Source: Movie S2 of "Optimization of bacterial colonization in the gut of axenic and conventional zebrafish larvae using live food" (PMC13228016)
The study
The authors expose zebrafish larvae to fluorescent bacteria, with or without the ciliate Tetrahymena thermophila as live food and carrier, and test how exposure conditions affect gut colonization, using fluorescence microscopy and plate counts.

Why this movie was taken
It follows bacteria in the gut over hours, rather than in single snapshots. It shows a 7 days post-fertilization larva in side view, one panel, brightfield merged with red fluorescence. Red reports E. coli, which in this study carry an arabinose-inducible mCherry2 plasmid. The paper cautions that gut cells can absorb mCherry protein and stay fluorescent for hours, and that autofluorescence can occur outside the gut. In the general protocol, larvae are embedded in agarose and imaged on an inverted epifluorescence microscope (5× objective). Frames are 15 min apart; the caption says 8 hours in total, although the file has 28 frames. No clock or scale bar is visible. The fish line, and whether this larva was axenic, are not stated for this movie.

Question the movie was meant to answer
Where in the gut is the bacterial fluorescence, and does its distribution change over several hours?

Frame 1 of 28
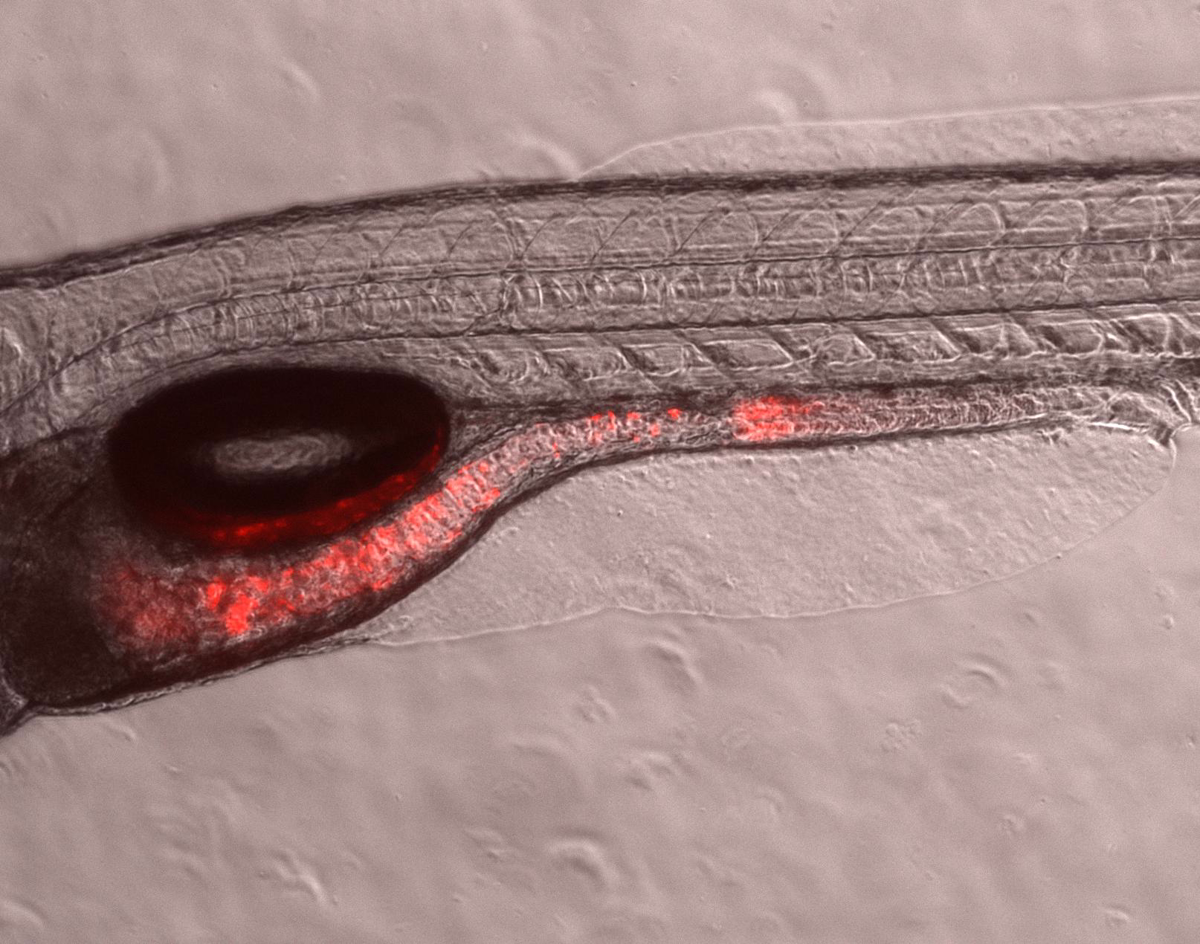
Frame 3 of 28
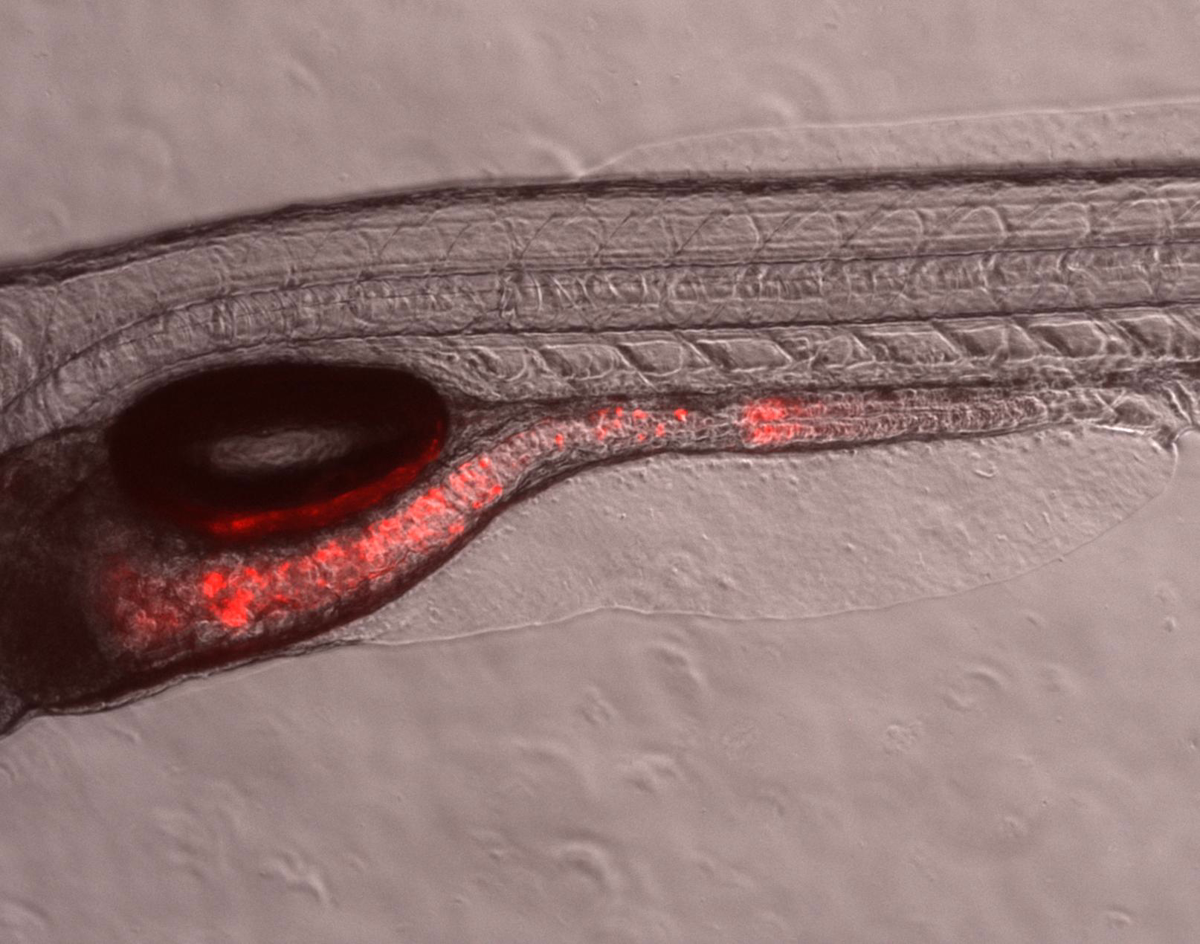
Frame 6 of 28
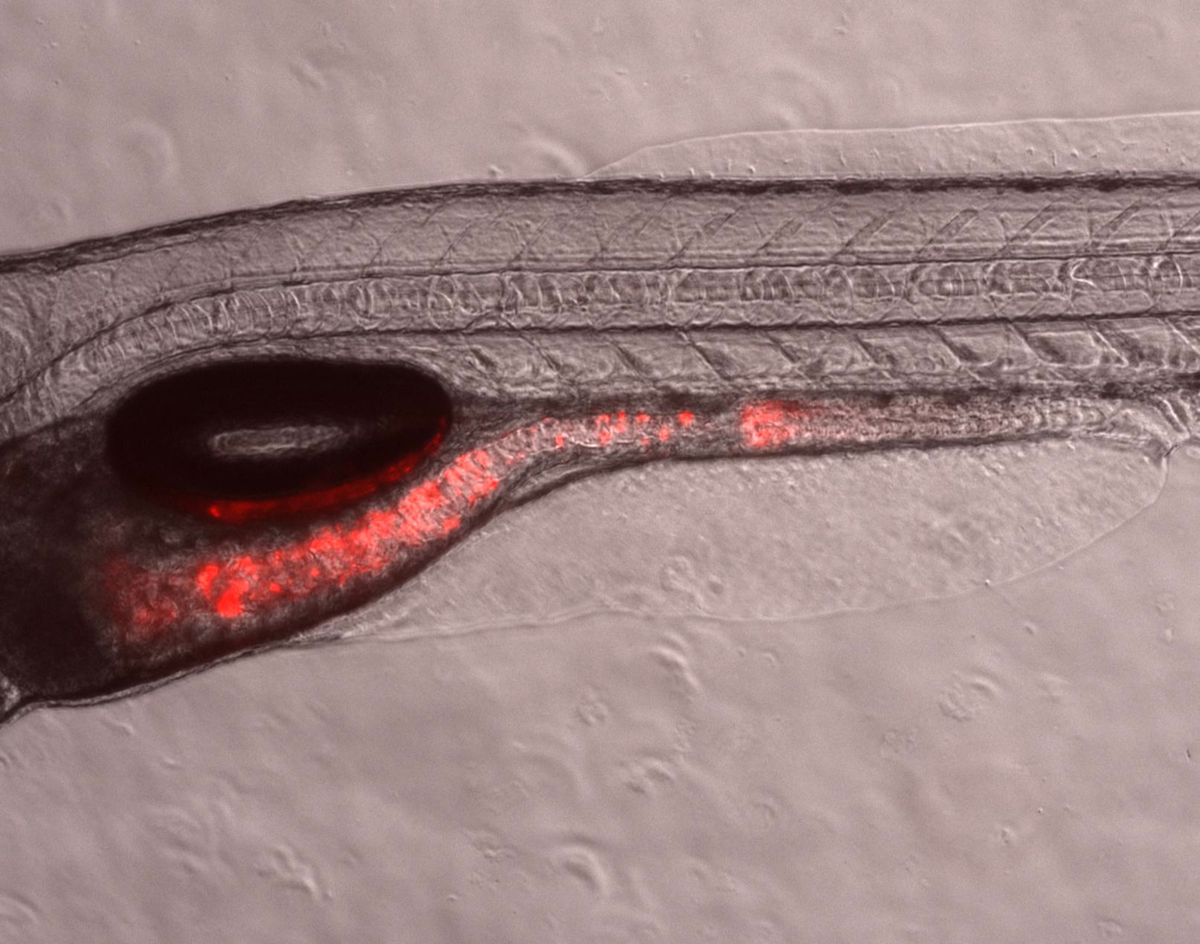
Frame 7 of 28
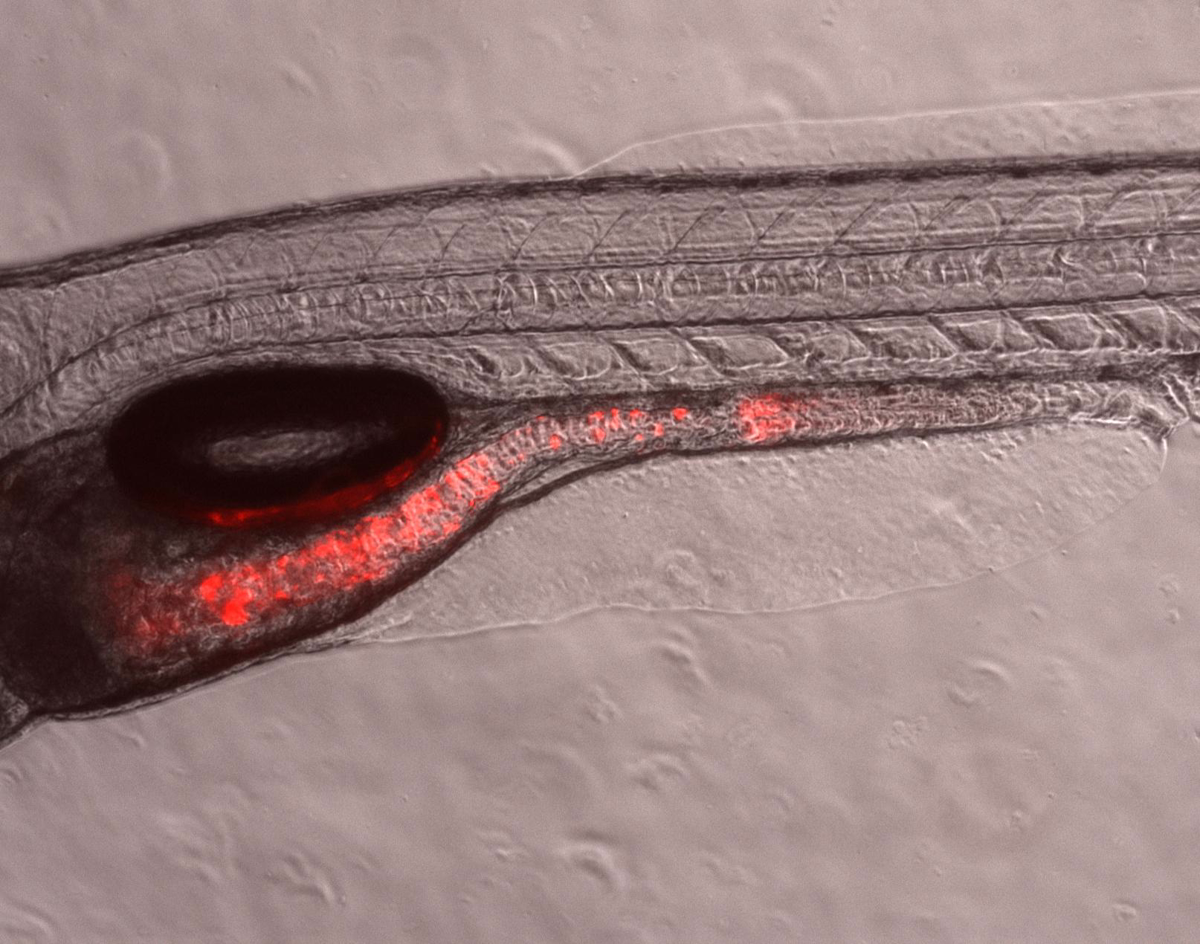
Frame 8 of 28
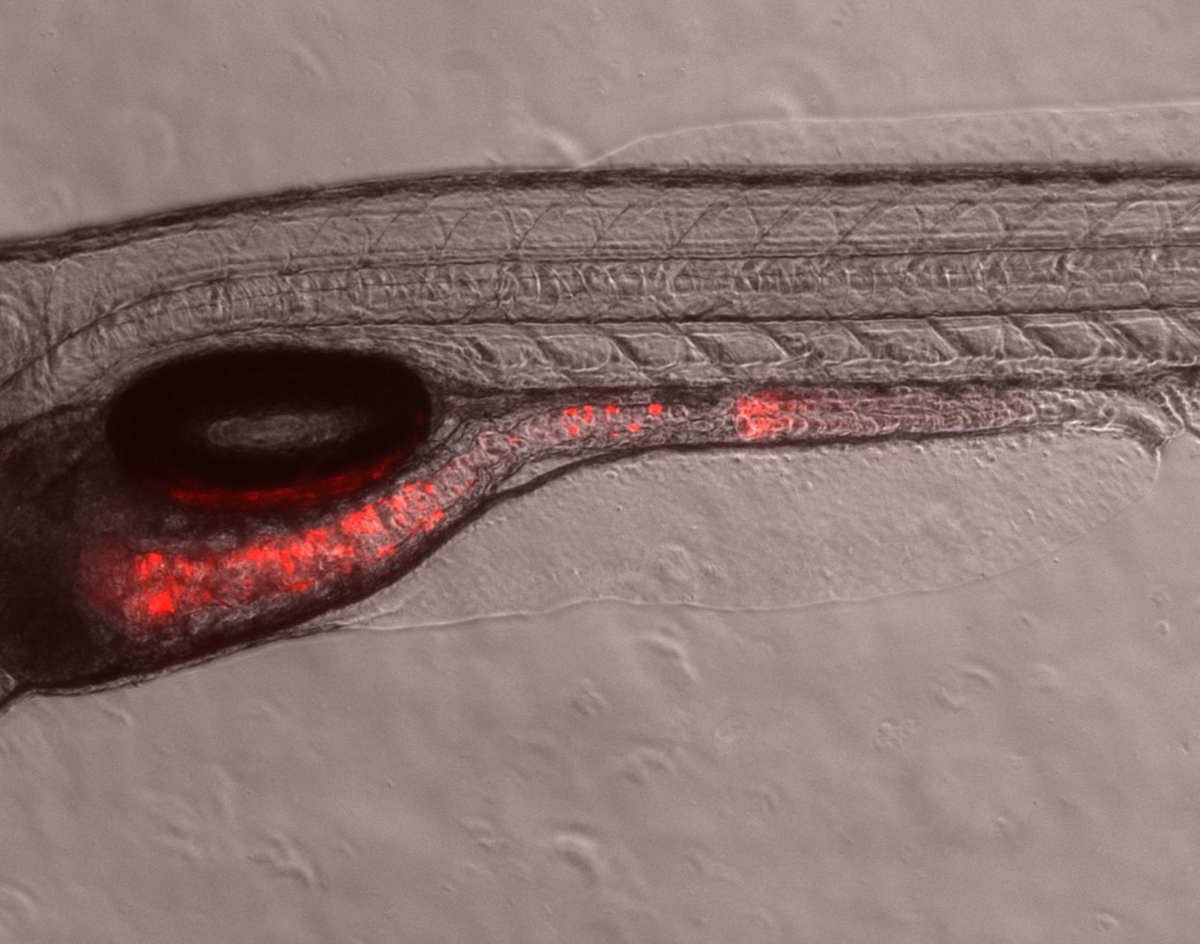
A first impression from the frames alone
The distal mCherry2 deposit fades in place while the spots just upstream do not. Seen: the block starts bright with a dim tail. It keeps its front edge and its place in the body, but ends clearly dimmer, with the tail shrinking most. By the earlier measurement it holds about half its starting signal at frame 15 and about 43% at frame 28. The fading is mostly in the first 4 h and then nearly stops. The mid-intestinal spots stay bright, so whole-image bleaching or defocus is a poor explanation. Established: lysosome-rich enterocytes in this region take up and degrade luminal protein. Inference: the block is mostly absorbed mCherry being broken down faster than it is replaced, and the late plateau is either a balance with new uptake or a degradation-resistant remainder. Unseen loss of adherent bacteria, or local focus change, remain possible. If the inference holds, the movie contains a host-cell clearance curve that would be misread as loss of colonization.

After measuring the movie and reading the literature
Red patch in protein-digesting gut region fades
In one young zebrafish filmed for about seven hours, the red signal in the gut stretch specialised for digesting swallowed protein faded in place to just over half, while eight bright spots just upstream did not fade, which fits gut cells slowly breaking down bacterial protein but was not tested directly.

What cannot be tested comes first: this is one larva in widefield, with no lysosome marker, z-stack, uptake mutant or second time-lapse. Fading is seen; its cause is inferred.

Lysosome-rich enterocytes are gut cells that swallow luminal protein and digest it. In Movie S2 a bright red block sits where the source paper marks this region. The first reader claimed that the block fades in place while spots upstream do not.

The core is real. The block falls to 67% of its start at frame 15 and 56% at frame 28; other windows give 55-56%, less loss than the reader's 43%. Its front edge stays within 13 pixels, drifting about 6. From frames 9-12 to 25-28 the block falls to 0.79, whereas 8 of 8 tracked spots keep at least 90%. Clipping does not hide an equal spot fade. Before frame 9 the spots cannot be matched well, so the fastest part of the fade lacks that control.

Several measurements limit the claim. The back and shoulder of the block shrink most (0.53-0.57), mainly early, but the far tail does not shrink (0.99). My earlier impression that the front fades most was edge drift. The pace is stepwise: a drop over frames 1-3, when background red also settles, then 5-7% of start per hour, then about 1% after frame 18. A floor is suggested, not established.

That the block is host-absorbed mCherry2 is likely (about 85%). The best evidence is Fig 7: with three E. coli strains in one larva, all colours share the strand upstream, but the abrupt-edged block is strong only in red. Against this, Figs 6C and 8A show spotty or weak red there, and Fig 7's display ranges are unknown. That the fading is net degradation is less sure (about 65%). It is slower than the published mTurquoise loss of over 75% in 2 h, and slow depth change, loss of lodged bacteria and some bleaching remain. Live bacteria could renew label in the spots, so they are an imperfect bleaching control.

The paper already says mCherry is absorbed here and keeps fluorescence for hours before degradation, though it plots no fading and elsewhere stresses sustained fluorescence. The nearest opened study, PMC11906160, measured uptake and clearance properly with purified proteins. What is left is a slow, single-animal example from bacteria-supplied protein, and a caution that fading in this block need not mean lost colonization.

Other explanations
1. Loss or reduced expression of bacteria lodged in that segment. For: no rods resolved at 5x; back and shoulder lose most early, as luminal material leaving would. Against: red-only block in Fig 7; fixed edge; no moving bolus. About 12%.
2. Slow focus/depth change or gut rotation. For: widefield, brightfield focus varies, gut moved and bulb dimmed at frames 7-9. Against: frame-to-frame sharpness does not explain the block (r=0.17); all 8 tiles fall while 8 of 8 spots hold. About 13%.
3. Photobleaching or illumination settling. For: background red excess falls from 23-24 to 21.5 in the first 4 frames; live bacteria could renew mCherry2, so spots are an imperfect bleaching control. Against: near tail 1.00 and far tail 1.05 over frames 9-28. About 8% as main cause; may add to frames 1-3.
4. Clipping or display artefact. Against: additive merge; capping at 20-80 grey levels leaves a net fall in block and none in spots, though at the lowest cap (20) the block's late fall is only 3%, since most pixels then sit at the cap. About 2%.

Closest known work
PMC11906160 (opened at passages; nearest): gavaged mCherry taken up by LREs; mTurquoise pulse-chase shows >75% loss in 2 h, slower with microbes; mCherry also enters goblet, enteroendocrine and other cells. Same: fluorescent protein cleared in place from LREs. Differs: purified protein, flushed lumen, confocal, many larvae; here bacterially supplied mCherry2, widefield, no flush, one larva, slower net loss. Left as new: only the slow fading of a bacteria-fed LRE block beside non-fading spots.
PMC13228016 (source; opened): same region and explanation in words; no kinetics.
PMC9464190 (opened at passages): mCherry uptake in posterior mid-intestinal LREs 2 h after gavage; no decay course in passages read.
PMC4942034 and PMC13229379 (search results only, not opened): bacterin uptake by zebrafish; bacteria with rotifer food.
Park et al. 2019 (cited by PMC11906160; probably the source's ref 50, not verified): the PMC id I tried was not in the open collection, so its mCherry kinetics are unchecked.

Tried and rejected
Front-weighted fading (my own reading): withdrawn after edge anchoring. Clipping as cause of spot stability: rejected by simulated fade and cap tests. Frame-to-frame focus: r=0.17. Whole-image bleaching as sole cause: rejected for frames 9-28 only. Single-exponential clearance: poorer fit. Fixed-window spot sums misled at frames 7-9 because spots moved; replaced by tracking.

